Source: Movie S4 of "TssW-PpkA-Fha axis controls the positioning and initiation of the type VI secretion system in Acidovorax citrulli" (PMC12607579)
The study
The T6SS is a contractile, spear-like machine that bacteria fire into neighbouring cells. The authors study how three proteins encoded in its gene cluster (TssW, the kinase PpkA and Fha) relate to where and when it is built.

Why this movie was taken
It belongs to a set in which these proteins are expressed from a plasmid in otherwise normal cells; a companion movie shows the empty plasmid. Here A. citrulli AAC00-1 expresses extra Fha. Both markers are chromosomally encoded: sfGFP_TssL (green) reports the T6SS membrane complex, and TssB_mCherry2 (red) reports the sheath. Live cells lie on an agarose pad, by wide-field microscopy. Panels are unlabelled; from their appearance, left to right: green/red merge, phase contrast with green overlay, green alone, red alone. One frame every 10 s for 5 min (clock 0 to 300 s). No scale bar is visible.

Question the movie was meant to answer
In cells expressing extra Fha, how are the membrane-complex and sheath markers distributed, and does either change over time?

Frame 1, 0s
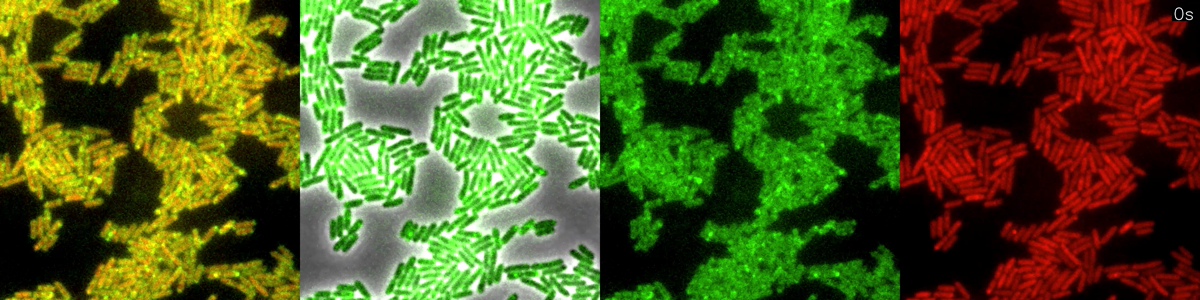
Acidovorax citrulli builds its T6SS across the cell envelope. TssL belongs to the membrane complex that anchors the machine; from other bacteria, we know that a baseplate docks there and a TssB/TssC sheath polymerises from it into the cytoplasm around an Hcp tube. The sheath contracts within milliseconds, driving the tube and its effectors outward, and ClpV then recycles the subunits. In *Pseudomonas* the kinase PpkA phosphorylates Fha, and in *Agrobacterium* Fha binds TssL that PpkA has phosphorylated (PMC3953482), so assembly may depend on the balance between kinase and Fha. Extra Fha could promote building, shift its location, or disturb that balance.

Already at the start, these crowded cells look mostly disassembled. TssB fills the cytoplasm fairly evenly, with only a handful of bright spots, some near a pole, and TssL is fine-grained with few distinct foci. The empty-plasmid companion looks quite different: most of its cells carry bright, compact foci of both markers. Compared with that one control field, extra Fha goes with a loss of TssL clusters as well as sheaths, which points to a block at or before the membrane complex rather than only at sheath polymerisation. TssB is still plentiful as a diffuse pool, so the sheath foci are not missing for want of TssB. TssB level varies between cells, probably reflecting expression differences.

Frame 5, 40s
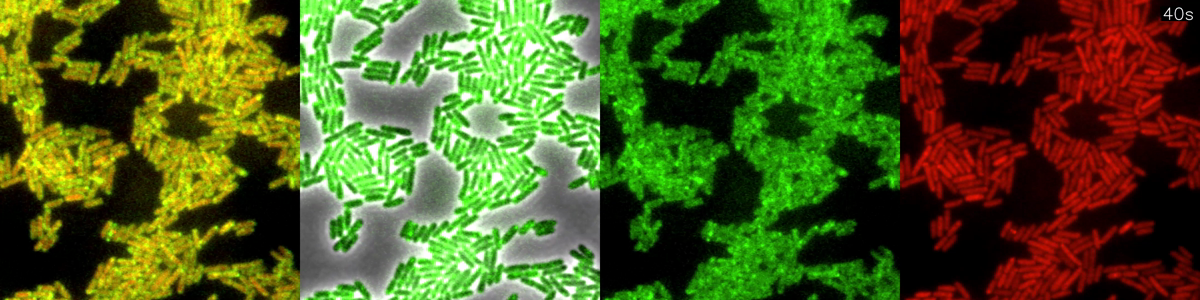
The T6SS pool looks nearly static over these 40 s: TssB stays mostly spread through the cytoplasm, and no cell shows a clear sheath growing across its width and then shortening. In *Vibrio cholerae*, sheaths extend over tens of seconds, contract within milliseconds and are then taken apart. The empty-plasmid cells, filmed at the same 10 s interval, show TssB foci appearing and vanishing throughout the field, so such turnover would be visible here if it were common.

One exception lies at the end of the short row of cells beside the lower patch. A bright TssB spot sits next to a strong TssL focus, resolves into two adjacent points at 10 s, merges into a slightly elongated spot over the TssL focus at 20 to 30 s, and weakens by 40 s. It could be a short sheath at a membrane complex or a mobile aggregate. A few polar TssB spots elsewhere hold their place while fading. A TssL focus at the exposed tip of a cell at a patch edge also stays put, as expected for an envelope-anchored complex, whereas the fainter TssL grain changes near the noise level and cannot be read as assembly or loss.

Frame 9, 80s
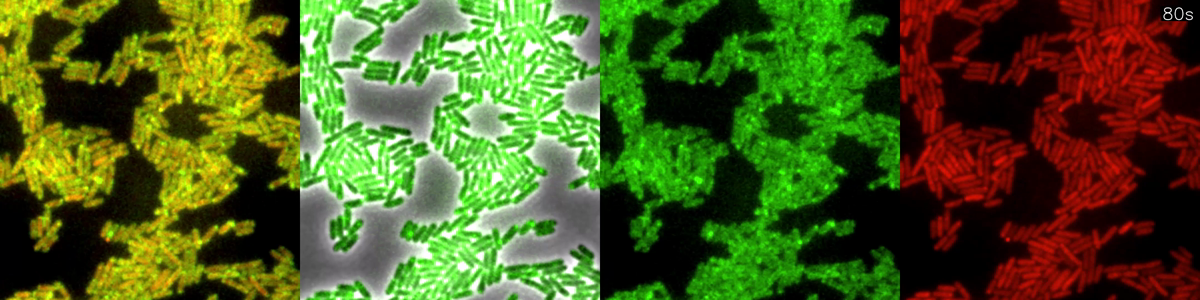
The T6SS stays largely disassembled: over another 40 s, TssB remains mostly dispersed in the cytoplasm, and no cell shows a resolvable sheath elongating and then shortening. Extra Fha is clearly not producing frequent, long sheaths, although short or rapid events could still be missed.

The clearest event is in the short row beside the lower patch. The TssB spot leaves its TssL focus: it is faint and split at 50 s, then compact and bright at the cell pole from 60 to 80 s, a shift of well over half a cell length, while the TssL focus does not move. A contracted sheath that detached from its anchor could drift to the pole in this way; a second short sheath built at the pole, or a mobile aggregate, would look similar. A focus change would not displace it sideways.

The few brighter TssL foci prove more durable than the grain around them, including one in the rounded patch, one beside the gap in the large patch and one at a cell pole facing open space. They fit anchored complexes or stable clusters, and most recruit no obvious sheath, so these rare survivors may be incomplete or held inactive.

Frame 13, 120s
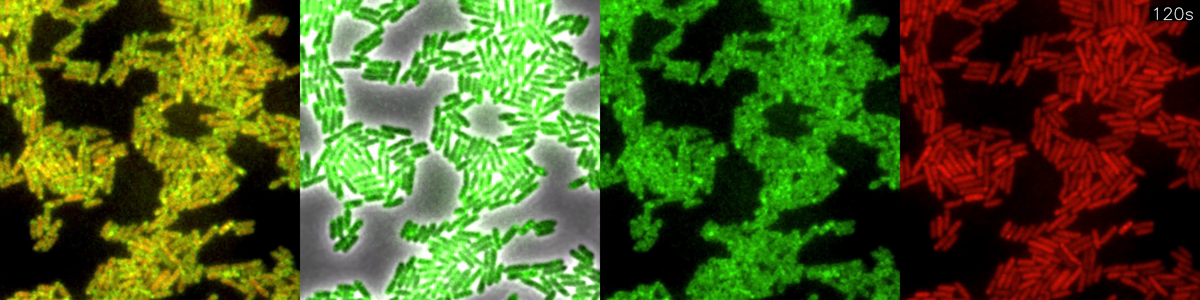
Most T6SS components stay unassembled through 120 s: TssB remains mainly a dispersed cytoplasmic pool, and no cell shows a resolvable sheath extending and then shortening. Extra Fha therefore still produces no visible wave of assembly, even where cells are tightly packed.

TssL keeps its most prominent focus near the lower edge of the rounded patch in every frame, now for 120 s, without an obvious sheath beside it. This strengthens the case for a stable complex or cluster, though not necessarily a firing-competent one. In the neighbouring strip of cells, a small group of TssL foci stands out more from about 100 s; local clustering is possible, but the change is close to the flicker.

The TssB spot in the short row leaves the extreme pole after 90 s and lies slightly back toward the fixed TssL focus at 100 to 120 s. It is somewhat weaker but still distinct. Small moves of this kind fit a loose contracted sheath or aggregate better than a structure held in the envelope; ClpV may be trimming it, though slow bleaching contributes to the dimming.

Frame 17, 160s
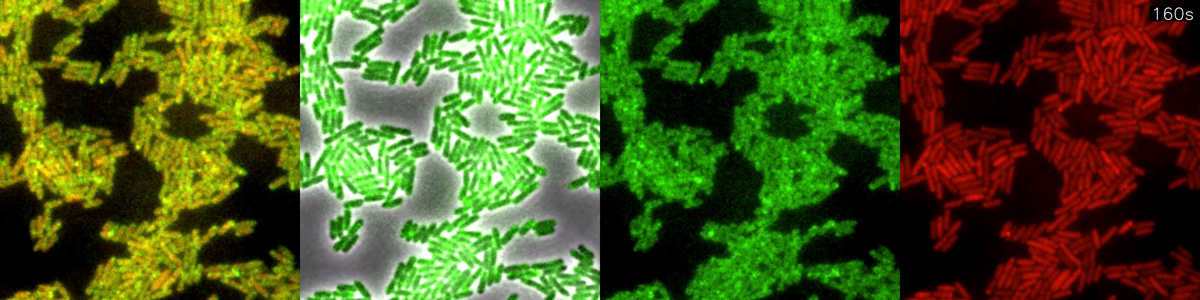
The T6SS still rests largely unassembled: TssB remains spread through the cytoplasm, and no cell shows a sheath extending and then shortening by 160 s. Crowding plus extra Fha is still not enough to produce visible widespread building.

TssL persists at its brightest sites, including the focus in the rounded patch, and the group in the neighbouring strip stays recognisable. This favours anchored complexes or stable clusters, while the surrounding grain only flickers.

The short row beside the lower patch again shows activity. At 130 s two TssB spots are present, one poleward and a new one on the fixed TssL focus; at 140 to 150 s a single larger, brighter spot overlaps that focus, and at 160 s it lies just beside it. A second short sheath may have been built on the same membrane complex, with the old remnant lost or merged. The alternative is one aggregate wandering back and splitting in appearance as it moves. Neither elongation nor contraction is resolved, but the return to the TssL site suggests that at least one cell may escape the general block.

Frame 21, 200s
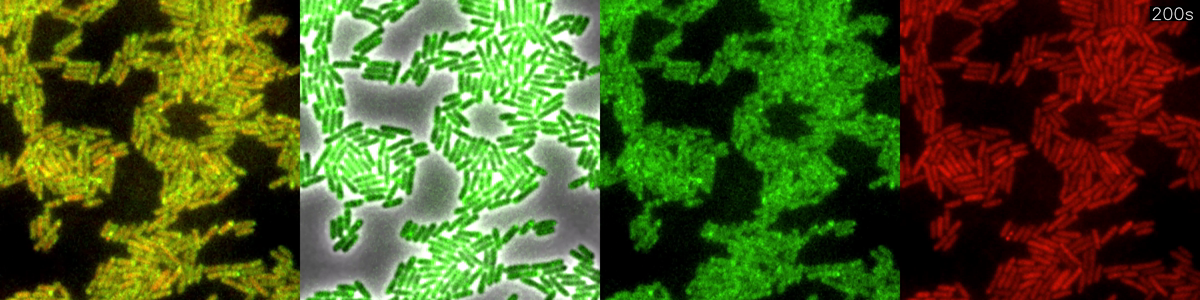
The T6SS remains mostly unassembled through 200 s: TssB stays dispersed in the cytoplasm in nearly every cell, and no sheath is seen extending and then shortening. Extra Fha and close neighbour contact still produce no visible wave of building.

The short row repeats its earlier pattern. The bright TssB spot moves from the TssL focus toward the pole at 170 to 180 s and reaches the pole at 190 s; at 200 s a second spot is present on the unmoved TssL focus while the polar one remains. Release of a contracted sheath followed by renewed building on the same anchor would explain both spots, though a fragmented or mobile aggregate remains possible. A stationary stalled sheath would not.

Elsewhere TssL changes only weakly. A focus at the cell edge facing the upper gap stands out at 190 and 200 s, while one at the lower left of the ring of cells around the central gap, distinct at 160 and 170 s, is muted by 180 s. Two frames of presence near the noise are weak evidence for gain or loss of complexes. The focus at the exposed cell tip on the right of the same patch stays in place, though weaker at 200 s.

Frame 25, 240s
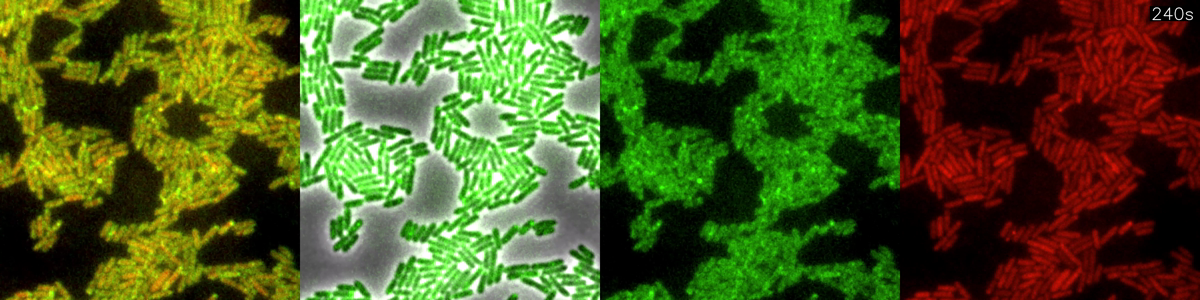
Most cells keep the T6SS disassembled through 240 s: TssB remains mainly a dispersed cytoplasmic pool, and no cell shows a sheath extending and then shortening. Four minutes of extra Fha in touching cells thus reveal no clear firing cycle, though brief or short sheaths could escape detection.

The two TssB spots in the short row now behave differently. The one beside the TssL focus stays bright to 230 s and is weaker at 240 s, while the polar one fades steadily from 210 s and is faint by 240 s. Fading over tens of seconds, faster than the diffuse pool bleaches, is what ClpV disassembly of a released contracted sheath would look like, though ClpV is not labelled.

TssL keeps its compact focus in the rounded patch in every frame, and a small TssB spot becomes distinct there at 230 to 240 s, after more than three minutes with little or none. The lasting membrane cluster may finally have recruited a short sheath, but the spot is faint and could instead have come into view.

TssL at the lower left of the ring brightens again at 210 s, then falls back by 240 s. Its return to the same site suggests a weak lasting cluster that flickers, rather than loss and rebuilding.

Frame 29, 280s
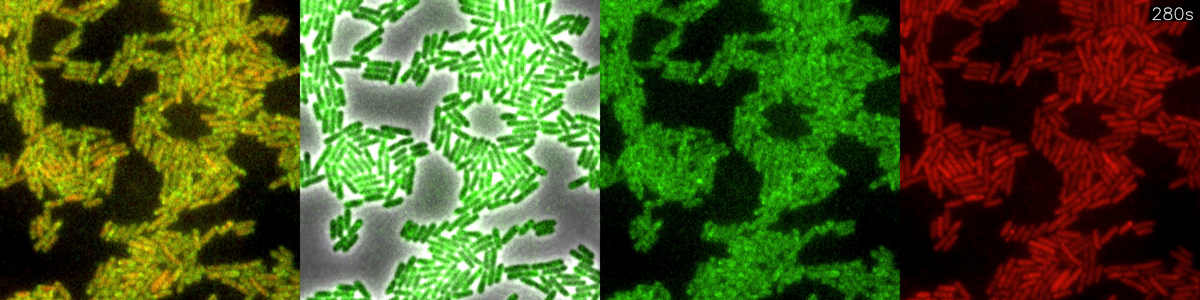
The T6SS is still mostly disassembled at 280 s: TssB remains a dispersed cytoplasmic pool, and no cell shows a sheath extending and then shortening. The rare exceptions stay small. In the short row, the TssB spot near the TssL focus holds its place but dims, and the polar one is nearly gone, which fits slow disassembly of a remnant with some bleaching. In the rounded patch, the small TssB spot at the lasting TssL focus persists from 240 through 280 s without lengthening, as a stalled short sheath or a contracted remnant might. At 280 s another compact TssB spot stands out at one pole of the TssB-rich cell in the chain on the far side of the lower patch; one frame cannot tell assembly from a passing cluster.

TssL foci weaken gradually across the field rather than in one step, as expected from bleaching. A TssL focus at a cell tip facing the upper gap is distinct at 280 s. It belongs to a different cell from the one that stood out at 190 to 200 s, and it has been recognisable for most of the movie, so it is a lasting cluster and not newly built.

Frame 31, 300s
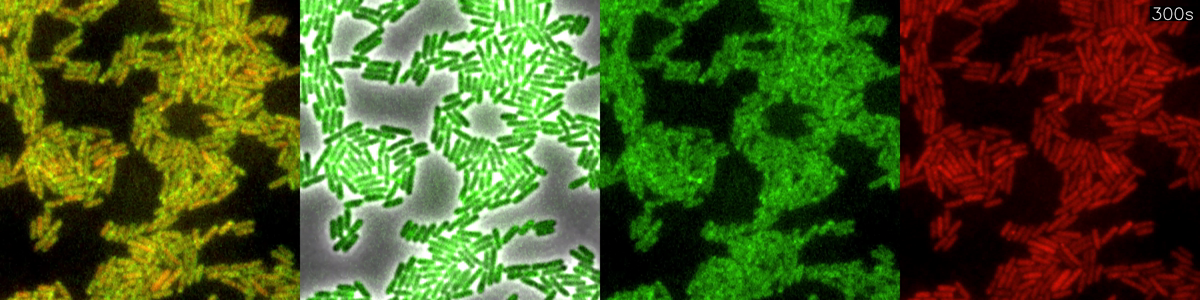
The T6SS ends the five minutes as it began, largely unassembled: TssB remains a dispersed cytoplasmic pool, and no cell shows a sheath extending and then shortening. The last TssB spots stay compact: one dim near the TssL focus in the short row, one on the TssL focus of the rounded patch, and one at a pole of the TssB-rich cell in the chain beyond the lower patch, present since 280 s.

TssL in the rounded patch stays strong at 290 and 300 s, and a second, weaker TssL focus brightens beside it; the focus at the exposed cell tip on the right of the large patch stands out at 290 s and is weaker at 300 s. These known sites fit lasting clusters that flicker, rather than a wave of assembly.

Extra Fha in otherwise normal cells thus leaves sparse TssL foci and mostly free TssB from the first frame to the last. The empty-plasmid cells keep many foci of both markers for the same five minutes, so extra Fha most likely represses assembly here. Excess Fha might tie up PpkA or TssL in unproductive complexes; the film does not report which. The pattern was set before imaging began, so the movie shows a maintained block, not its onset.

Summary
The T6SS is a contractile spear built on the envelope. As known from other bacteria, TssL helps form the membrane complex, and a TssB/TssC sheath polymerises from the docked baseplate, contracts within milliseconds and is recycled by ClpV. In these crowded *A. citrulli* cells expressing extra Fha, the system is largely disassembled from 0 to 300 s. TssB is mostly a dispersed cytoplasmic pool and TssL a fine grain with sparse foci, whereas the empty-plasmid companion has bright foci of both markers in most cells, with TssB foci that come and go. The main exception is a cell at the end of the short row beside the lower patch. There, TssB spots lie near a fixed TssL focus at 0 to 40 s, at the cell pole at 60 to 90 s, back on the focus at 140 to 150 s, at the pole again at 190 s, and at both places from 200 s, after which the polar one fades. In the rounded patch, a lasting TssL focus gains a small TssB spot by about 240 s. Both markers dim gradually, probably by bleaching.

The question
With extra Fha, TssL is distributed as fine grain plus sparse foci, some at poles or exposed cell edges, and TssB is mainly diffuse with rare compact spots. Neither shows sustained field-wide redistribution over 300 s. Judged by one contrast criterion scaled to each field's brightness, this field has about 7 to 19 TssB foci per frame against 174 to 285 in the empty-plasmid field, and about 31 to 43 TssL foci against 264 to 318, although the control field holds less cell area. Extra Fha therefore appears to repress clustering of the membrane complex and assembly of the sheath. This rests on one field per strain and on display-scaled images; Fha and TssL protein levels and actual secretion are not reported, and sheaths too short or brief for 10 s sampling could be missed.

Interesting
First, extra Fha, normally a positive factor, goes with loss of TssL foci as well as TssB foci, so the block probably lies at or upstream of the membrane complex. In *Agrobacterium*, Fha binds TssL phosphorylated by PpkA (PMC3953482), and in *Serratia*, PpkA phosphorylates Fha to overcome TagF inhibition of membrane-complex assembly (PMC6082577). Excess Fha might outnumber the kinase or hold TssL in an unproductive state. In the companion with both PpkA and Fha, foci of both markers are intermediate, which suggests that supplying kinase partly relieves the block. I am fairly sure of the loss, not of its cause. Titrating Fha against PpkA, with Fha mutants unable to bind phosphothreonine and blots of TssL, would test it.

Second, the short-row cell may be an escaper: TssB twice leaves a stationary TssL focus for the pole, and spots reappear at the focus. Repeated building on one anchor with release of contracted sheaths would explain this, but a mobile aggregate could too; confidence is low because it is one cell. Faster, higher-resolution imaging with ClpV labelled, plus a TssL deletion, would separate these.

Third, neighbouring cells differ in diffuse TssB brightness from the first frame, yet most remain without foci. Sheath protein supply is therefore probably not what limits assembly here. I am fairly sure of the difference, less of its meaning. A constitutive reference fluorophore and single-cell measurement of Fha level could show whether escaping cells simply carry less Fha.

